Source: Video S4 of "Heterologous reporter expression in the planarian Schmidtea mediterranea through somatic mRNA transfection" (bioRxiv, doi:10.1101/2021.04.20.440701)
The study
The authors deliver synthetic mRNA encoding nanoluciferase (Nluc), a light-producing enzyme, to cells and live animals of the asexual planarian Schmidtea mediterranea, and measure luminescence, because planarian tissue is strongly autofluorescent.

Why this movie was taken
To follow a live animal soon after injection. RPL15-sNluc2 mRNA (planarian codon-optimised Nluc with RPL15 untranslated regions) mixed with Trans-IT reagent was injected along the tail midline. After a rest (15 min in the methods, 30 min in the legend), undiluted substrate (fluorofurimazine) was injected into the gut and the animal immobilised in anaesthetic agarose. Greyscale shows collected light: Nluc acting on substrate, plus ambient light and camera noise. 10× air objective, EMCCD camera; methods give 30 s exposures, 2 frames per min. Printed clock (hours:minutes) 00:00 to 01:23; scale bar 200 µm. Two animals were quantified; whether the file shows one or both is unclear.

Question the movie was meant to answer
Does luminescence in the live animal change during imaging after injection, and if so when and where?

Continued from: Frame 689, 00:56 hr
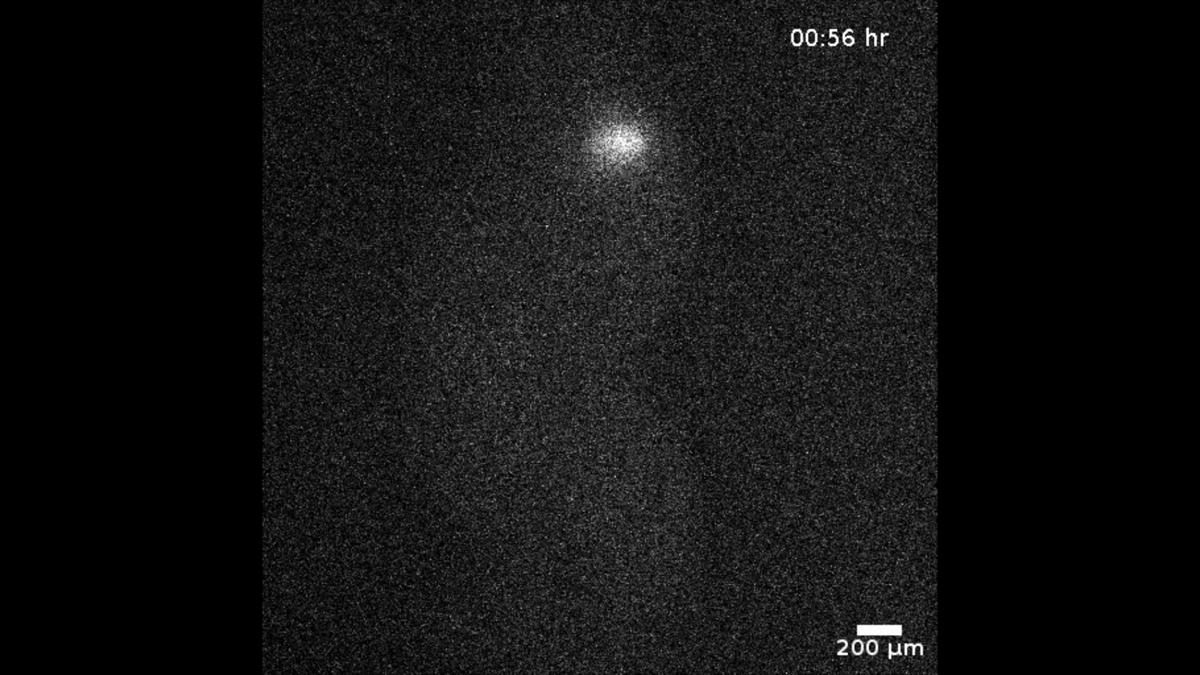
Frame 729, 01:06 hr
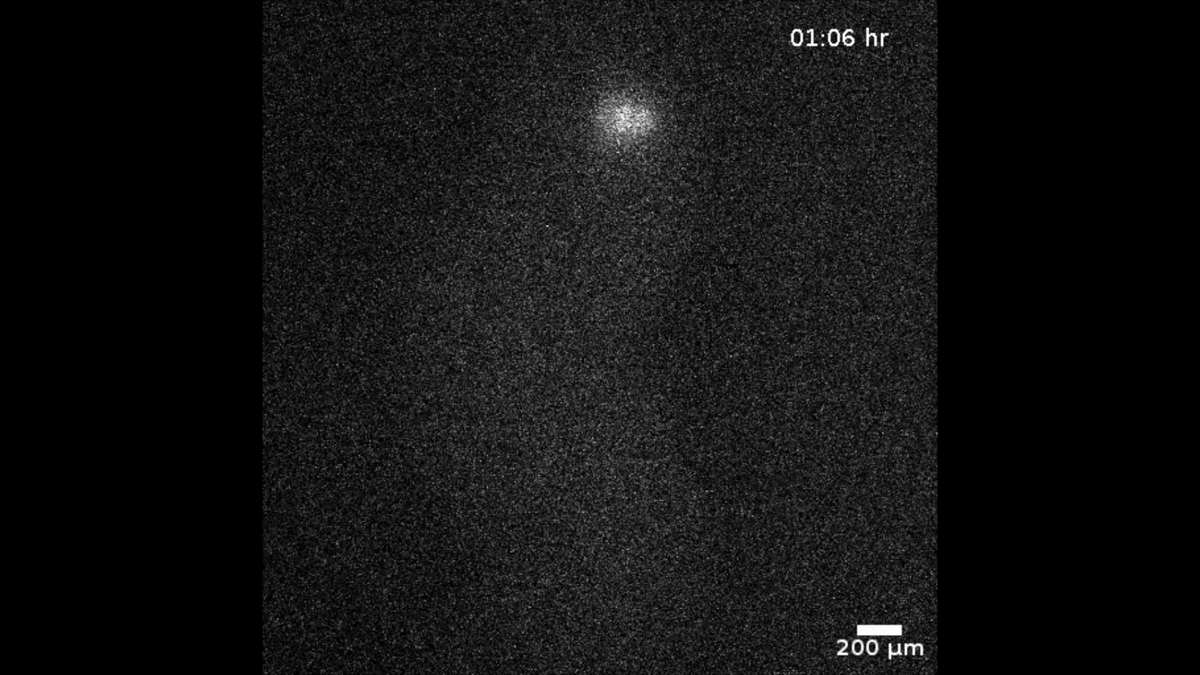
The second animal's cells keep losing light output, so losses still outweigh any new Nluc or substrate reaching them. The focus fades at a fairly steady pace through the whole interval and loses about a fifth of its summed light from 56 to 66 minutes, while the rest of the body stays about as faintly pale, so the loss still looks local.

The body is also moving again. The focus travels about 100 µm toward the near end of the body, almost all of it after 59 minutes, which is faster than its creep over the previous interval, and the faint flank outline shifts too. Slow muscle activity or slippage in the agarose probably carries the source, since the focus stays compact.

The fading was already under way at about the same pace before 59 minutes, when the source was nearly still, so this movement is not its main cause. Defocus should also broaden the glow as its core fades, yet its width at half height stays at about 220-235 µm. A deeper or tilted source could still lose some light. Substrate depletion remains the likelier cause, with enzyme loss or limited oxygen possible.

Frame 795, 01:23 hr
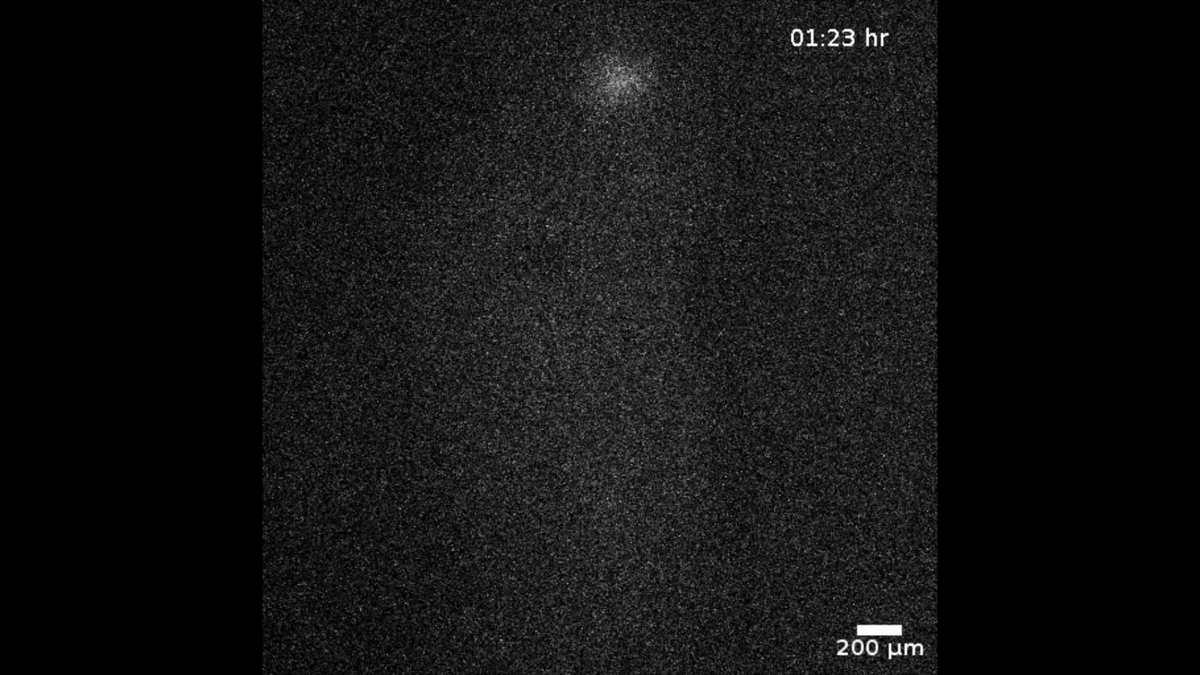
The second animal's cells keep losing light output to the end of the recording, where the focus gives only about a third of its 25-26 minute peak. The decline runs throughout this interval, by roughly a sixth from 66 to 72 minutes and then faster in proportion to the light that remains, so the bright core disappears. The rest of the body stays about as faintly pale, so the loss is not a general fall in ambient light or camera gain.

The body keeps moving: the focus travels about 175 µm farther toward the near end, and the indented flank straightens, probably as muscle relaxes or the animal extends. About two-thirds of that travel comes before 75 minutes, and the drift slows while the proportional fading quickens. The focus also stays equally compact. Movement or defocus alone therefore explains the dimming less well, although depth is still unmeasured. Local substrate depletion again looks the likelier cause, with Nluc inactivation, enzyme loss or limited oxygen possible.

The two animals therefore differ: the first was at its brightest at 83 minutes after a late rise, whereas this one rose early, levelled off and declined. Both showed one local focus, fitting Nluc expression near an injection site, but without an mRNA-free animal neither proves it.

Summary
Injected Nluc mRNA must enter planarian cells, escape endosomes and be translated in the cytoplasm. Nluc then oxidises fluorofurimazine arriving from the gut, using oxygen, so light reports enzyme and substrate meeting in tissue.

In the first animal, tissue gave no convincing light for about 35 minutes. A background glow faded, dropped abruptly at 16–17 minutes, and returned over body and surroundings together only at 26–27.5 minutes, which fits stray light rather than Nluc. One focus became detectable at 35–36 minutes, rose steeply to about 70, then climbed slowly by about a fifth more to near the end at 83. The second animal, where the clock restarts, had a faint focus from 00:00. It rose most steeply between about 10 and 18 minutes, peaked at 25–26, lost only about 15% by 45, then declined steadily to about a third of its peak at 83.

The rises fit translation near an injection site, probably with Nluc accumulating. The decline probably reflects local substrate depletion, though enzyme loss, limited oxygen or a change in depth could contribute. Tissue scatter hides the source cells in both animals.

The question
Yes, luminescence changes in both animals, and the movie answers when clearly but where only partly. In the first animal, nothing is distinct at 00:00 or 00:25, yet a bright focus stands over a flat background at 01:09 and is as bright or brighter at 01:23. In the second, the focus is faint at 00:00, clear at 00:10, brightest around 00:25, only slightly lower at 00:45 and much weaker at 01:23. Light stays at one focus per animal. In the first it lies on the midline of the body as last outlined, a little over 1 mm from the narrow end, which fits a tail-midline injection if that end is the tail; the tissue and cell types cannot be identified. The movie does not show that translation sets the timing, because substrate delivery could shape the same curves and no mRNA-free animal is included.

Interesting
1. The two animals differ in time course: late rise without decline, against early rise, levelling and fall. Different mRNA uptake, substrate access or waiting time could explain this. I am sure of the difference, not its cause. Dissociated planarian cells in the companion recording also light up and then fade, but over hours, so the second animal's fall is comparatively fast. Re-inject substrate during the decline and assay Nluc in lysates: recovery would point to substrate, persistent loss to enzyme.

2. Light stays in one focus, without a visible gut-branch pattern. In other planarian work transfection reagent kept injected plasmid DNA concentrated at its injection site between the posterior gut branches [PMC13563047], so uptake may be confined there; or substrate may reach only cells there. I am fairly sure of the single focus, less of its meaning. Co-inject labelled mRNA, then section the tissue and stain for Nluc and cell-type markers.

3. The second animal's focus changes from a crescent to an oval, then drifts roughly 500 µm between 10 and 83 minutes, and the body's indented flank shifts too. Residual muscle activity probably carries it, though agarose slippage is possible. The glow was already fading before the faster drift after 59 minutes and did not broaden, so movement is probably not the main cause of the dimming. Image inert luminous beads in the tissue and compare anaesthetic doses.

